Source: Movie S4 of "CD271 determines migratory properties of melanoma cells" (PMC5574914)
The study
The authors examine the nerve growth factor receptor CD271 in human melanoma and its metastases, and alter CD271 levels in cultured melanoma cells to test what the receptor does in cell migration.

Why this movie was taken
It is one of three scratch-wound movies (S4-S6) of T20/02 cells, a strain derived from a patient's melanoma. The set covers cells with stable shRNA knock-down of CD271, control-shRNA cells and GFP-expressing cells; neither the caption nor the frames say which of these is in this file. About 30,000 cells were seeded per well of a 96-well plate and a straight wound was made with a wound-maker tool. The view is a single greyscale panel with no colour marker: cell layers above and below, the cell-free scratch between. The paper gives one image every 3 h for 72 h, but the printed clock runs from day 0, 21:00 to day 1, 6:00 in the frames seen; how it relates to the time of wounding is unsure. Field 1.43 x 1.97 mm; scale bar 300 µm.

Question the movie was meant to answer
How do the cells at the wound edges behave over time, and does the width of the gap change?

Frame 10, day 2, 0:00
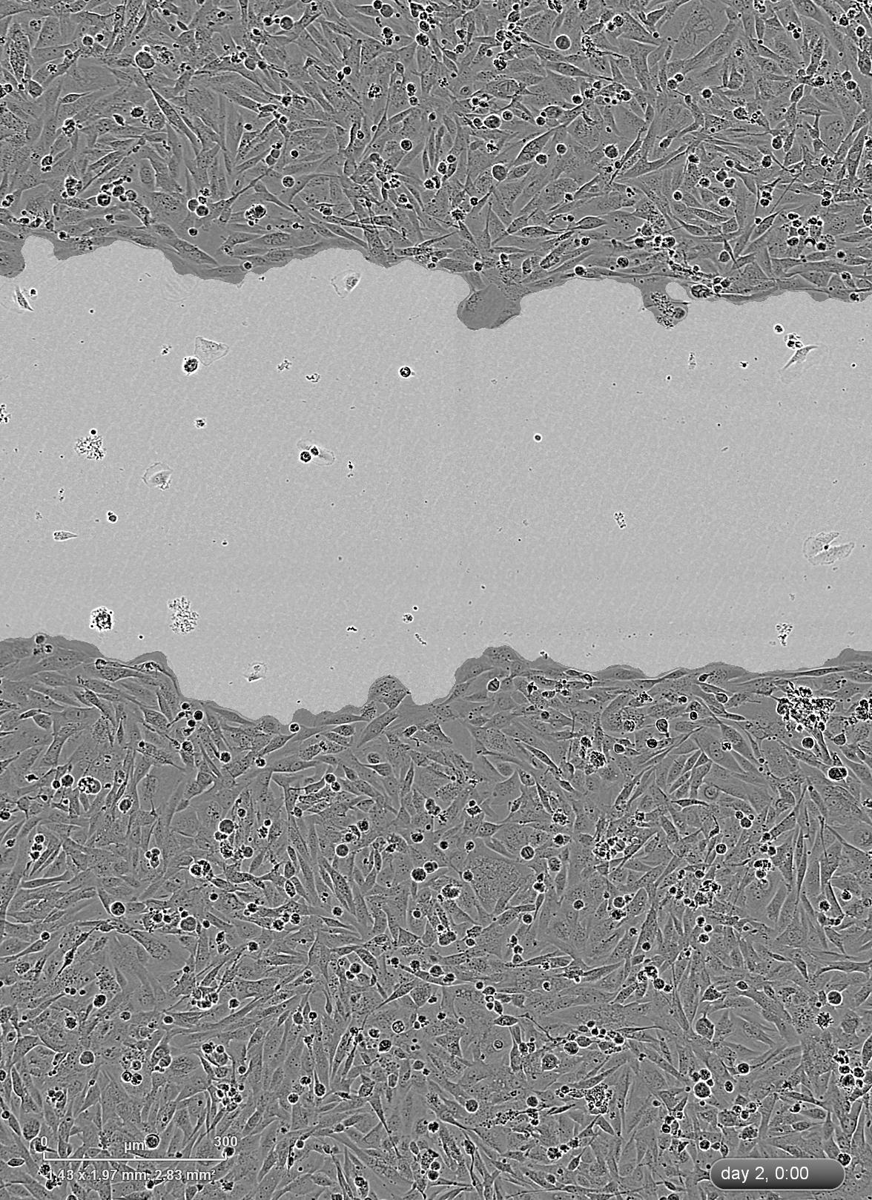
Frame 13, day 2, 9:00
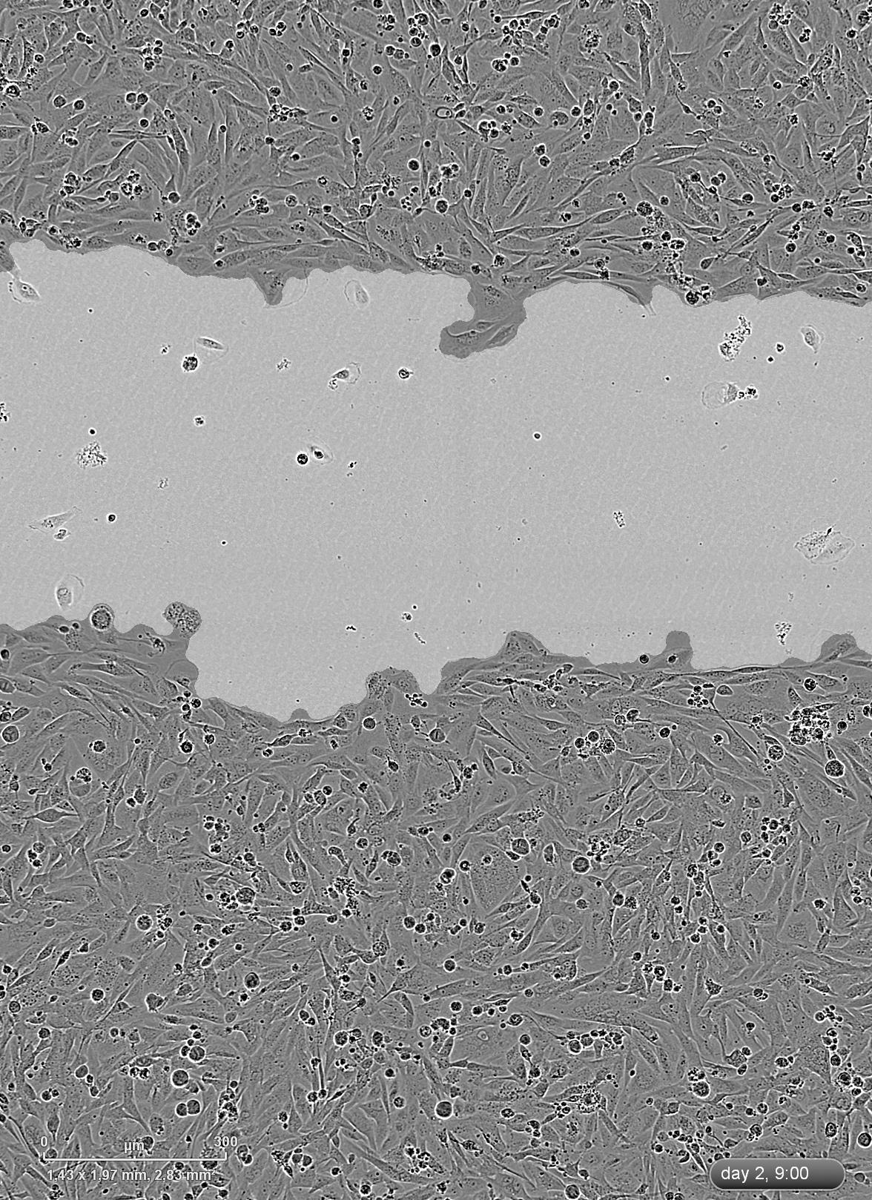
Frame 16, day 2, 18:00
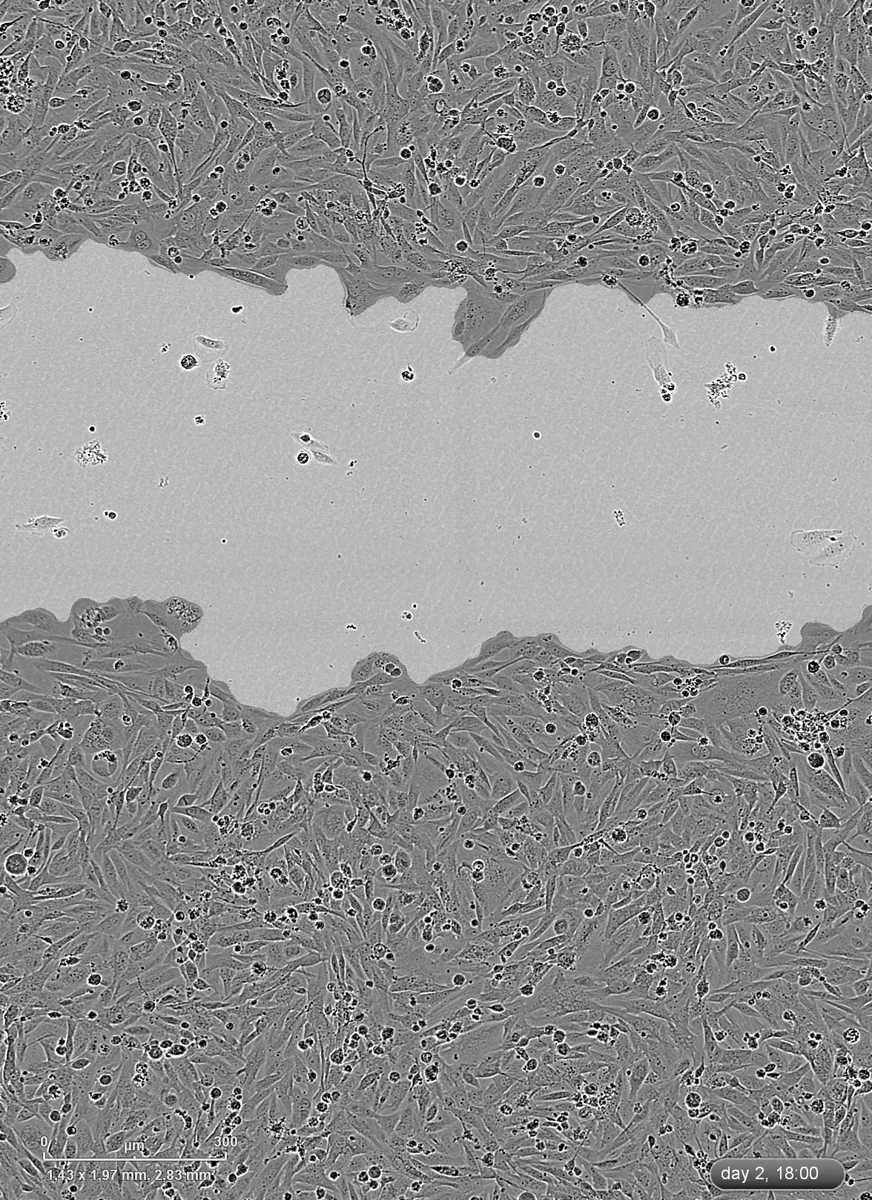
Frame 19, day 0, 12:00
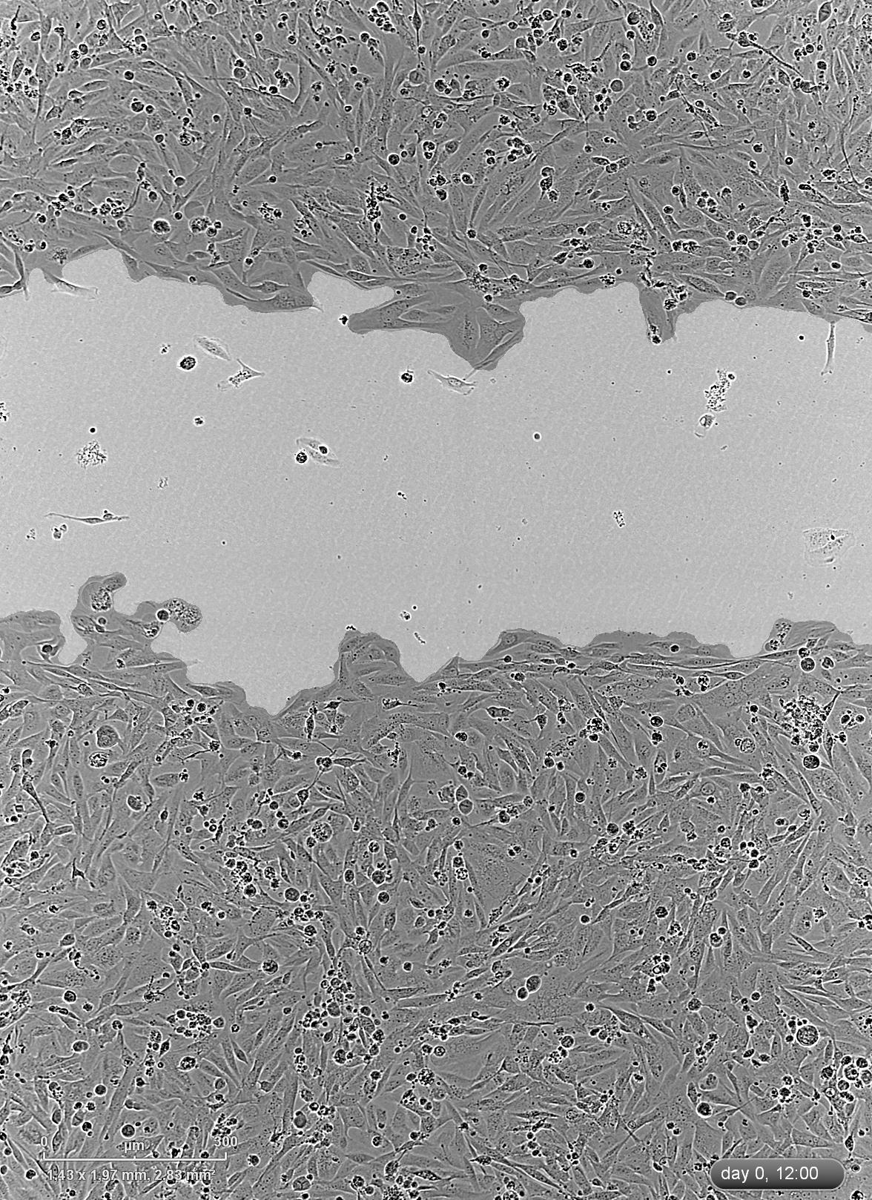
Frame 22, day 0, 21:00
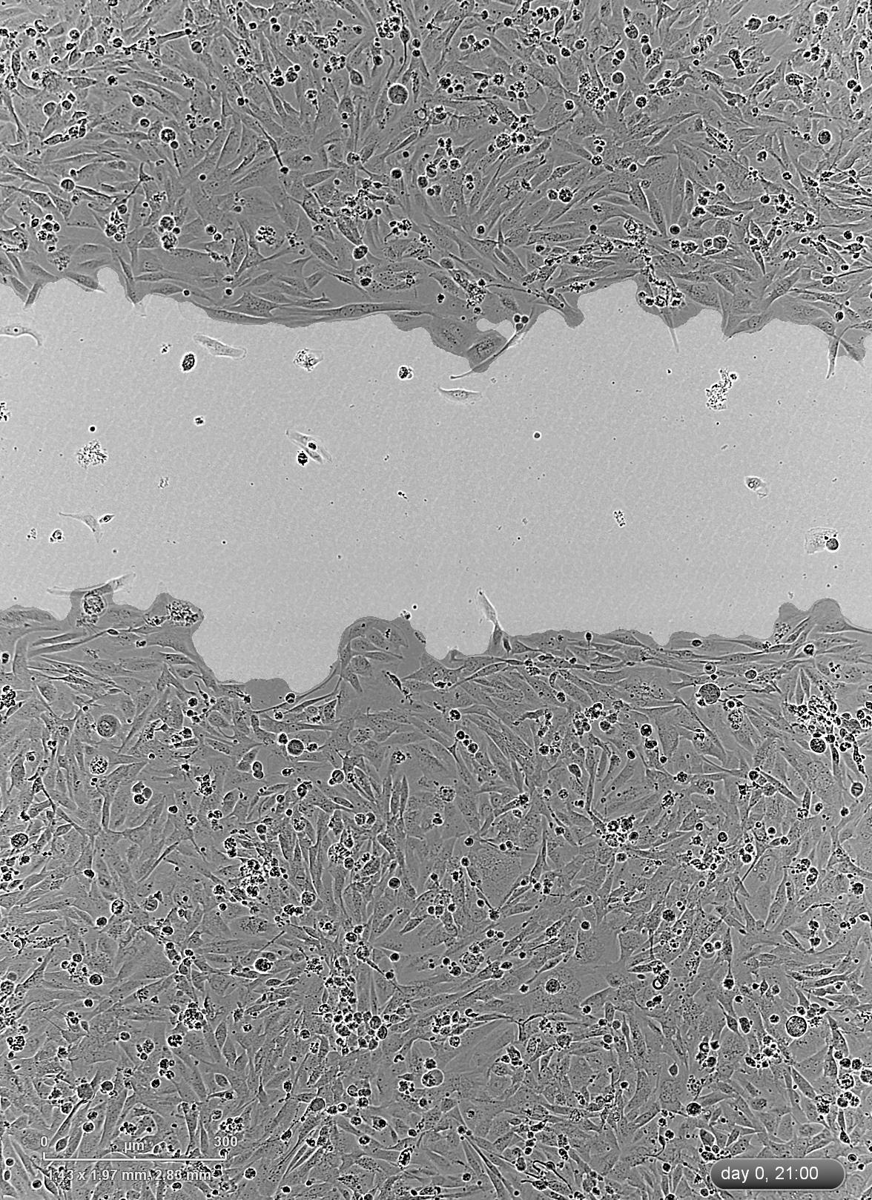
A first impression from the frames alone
A loose cell appears to sweep up long-stationary debris, carry it for about a day and bring it into the sheet. Frames: two small debris clusters stay in place from frame 1 until loose cells reach them around frames 13-15. They are then gone from their sites, and a debris-laden cell appears at frame 16, moves around the gap and joins the upper sheet by frame 23. Established: cells can bind, drag or engulf particles and cell fragments. Inference: the migrating cell cleared the substrate and kept its cargo while elongating and contracting. Uptake and surface attachment cannot be separated here. Tumour cells tidying a wound bed would be a separate activity from closing it.

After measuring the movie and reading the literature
One loose melanoma cell carries debris in wound
In one scratch-wound movie, one loose melanoma cell picks up two specks of debris that had sat still for over a day, carries them for about 30 hours and ends in the upper wound edge, but debris touched elsewhere in the same wound was often dropped or left, so this looks like debris sticking to moving cells and not wound cleaning.

Internalisation could not be tested in these unlabelled images, and the one quantitative test of the load came out against simple addition. What follows rests on one cell and two clusters.

A scratch leaves scraps on the bare plastic. Two of them, in the upper part of this gap, do not move for 33 and 42 hours; then each site falls to blank background while neighbouring scraps stay to frames 23 and 25. Drift is too small to explain this. A loose cell from the upper edge has the first scrap at its rear at frame 13. At frame 15 that scrap is perched on it and its front touches the second; at frame 16 the second is gone and a cell full of coarse granules stands about 140 um away. It then wanders for a hand-read 700 um and lies in the upper edge at frame 23. The second transfer and the cell's identity over the longest steps are inferred, since frames are three hours apart.

The granule signal is higher afterwards, by about 70% of the two scraps on average. But it does not step up when each is taken, and had doubled before any contact, so cell shape matters and the measure proves little. Direct sight is better: part of the load lies outside the cell body in 5 of 10 frames, within its outline in 4, unclear in 1. Some is thus likely carried on the surface, at least to frame 20; later uptake stays open.

Is it tidying? Among 10 hand-picked scraps touched by cells or the edge, 5 left their sites, but 3 were moved and left in the gap, 1 stayed and 1 was overgrown. The largest of the abandoned ones had been held by the upper edge and ended outside it. Sticking and dragging account for this without a clearing activity.

In S5, which closes, 1 of 2 followed scraps was shifted by cells over about 70 um, the other held for some frames of contact; no long carriage was seen. CD271 dependence is untested. S4 is very probably the knock-down, since its outline matches Figure 3B at 0 and 72 h.

The paper follows closure only. The nearest paper opened shows motile cells, melanoma included, clearing beads from their path; melanoma cultures can also engulf dead cells. What is left as new is small: one cell carrying natural debris for about 30 hours. Labelled debris and confocal sections would settle surface against uptake.

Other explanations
1. Mostly internalised load by frames 22-23 (about 25%). For: granules lie within the outline in 4 of 10 frames, including 21 and 22; melanoma cultures take up dead cells. Against: outside the body in 5 of 10, as late as frame 20. Cannot be decided without label.
2. Own vacuoles or blebs (about 8%). For: stepwise signal does not add up, and it doubled before contact. Against: B itself is seen on the cell at 13 and 15; coarse beads absent at 9-12.
3. Clusters floated off and an unrelated laden cell came in (about 5%). For: A's move falls between frames, with a 140 um step. Against: both losses coincide with contact after 33-42 h of stillness.
4. Purposeful clearing (under 5%). Against: 3 of 10 contacts end with debris moved but left in the gap, including a large mass taken from the edge outwards; 1 of 10 unmoved. The other 5 left their sites, which clearing would also predict.
5. Drift, focus or splice (under 2%). Against: static controls; losses precede the clock reset.
6. CD271-dependent: untested. One knock-down movie and one control, 1 of 2 clusters moved in the control; no rate can be compared.

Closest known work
NEAREST, opened: PMC2195451. Phagokinetic tracks: motile cells, including B16-F10 melanoma filmed over hours, clear 340 nm beads from the substrate, depending on how firmly beads stick. Same: migrating melanoma cells remove substrate-bound particles. Differs: coated beads, not cell debris in a scratch. Left as new: only the following of natural debris on 1 melanoma cell for about 30 h, ending in the wound edge.
PMC10453162, opened: all twelve melanoma cultures tested formed cell-in-cell structures with heat-killed cells, 2.2-13.0% when adherent, fixed after 5 h. Same: melanoma handling dead cells. Differs: proven uptake, no carriage.
PMC6796833, opened: NIH3T3 cells engulf dead peers. Differs: fibroblasts, no transport described in the passages read.
PMC9632905, abstract only: engulfment by senescent tumour cells.
Ten searches found no paper on debris carriage in a scratch wound; a limited search.

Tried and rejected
Additive load: rejected as proof after a check, because the signal does not rise stepwise by B or A and had doubled before contact; the resident debris-free cell (740-1,224) and newcomer (186-233) are lower but were measured in smaller circles. A check used wrong cell positions and was discarded; frame 23 in a check is invalid under the grey mask. The automatic census mixes live cells with debris, so no pick-up rate is given. A check could not test the clock gap. My first draft gave 36-45 h of stillness; the frames give 33 h and 42 h. It also said the second S5 cluster was never moved; it holds to frame 13 and then turns.

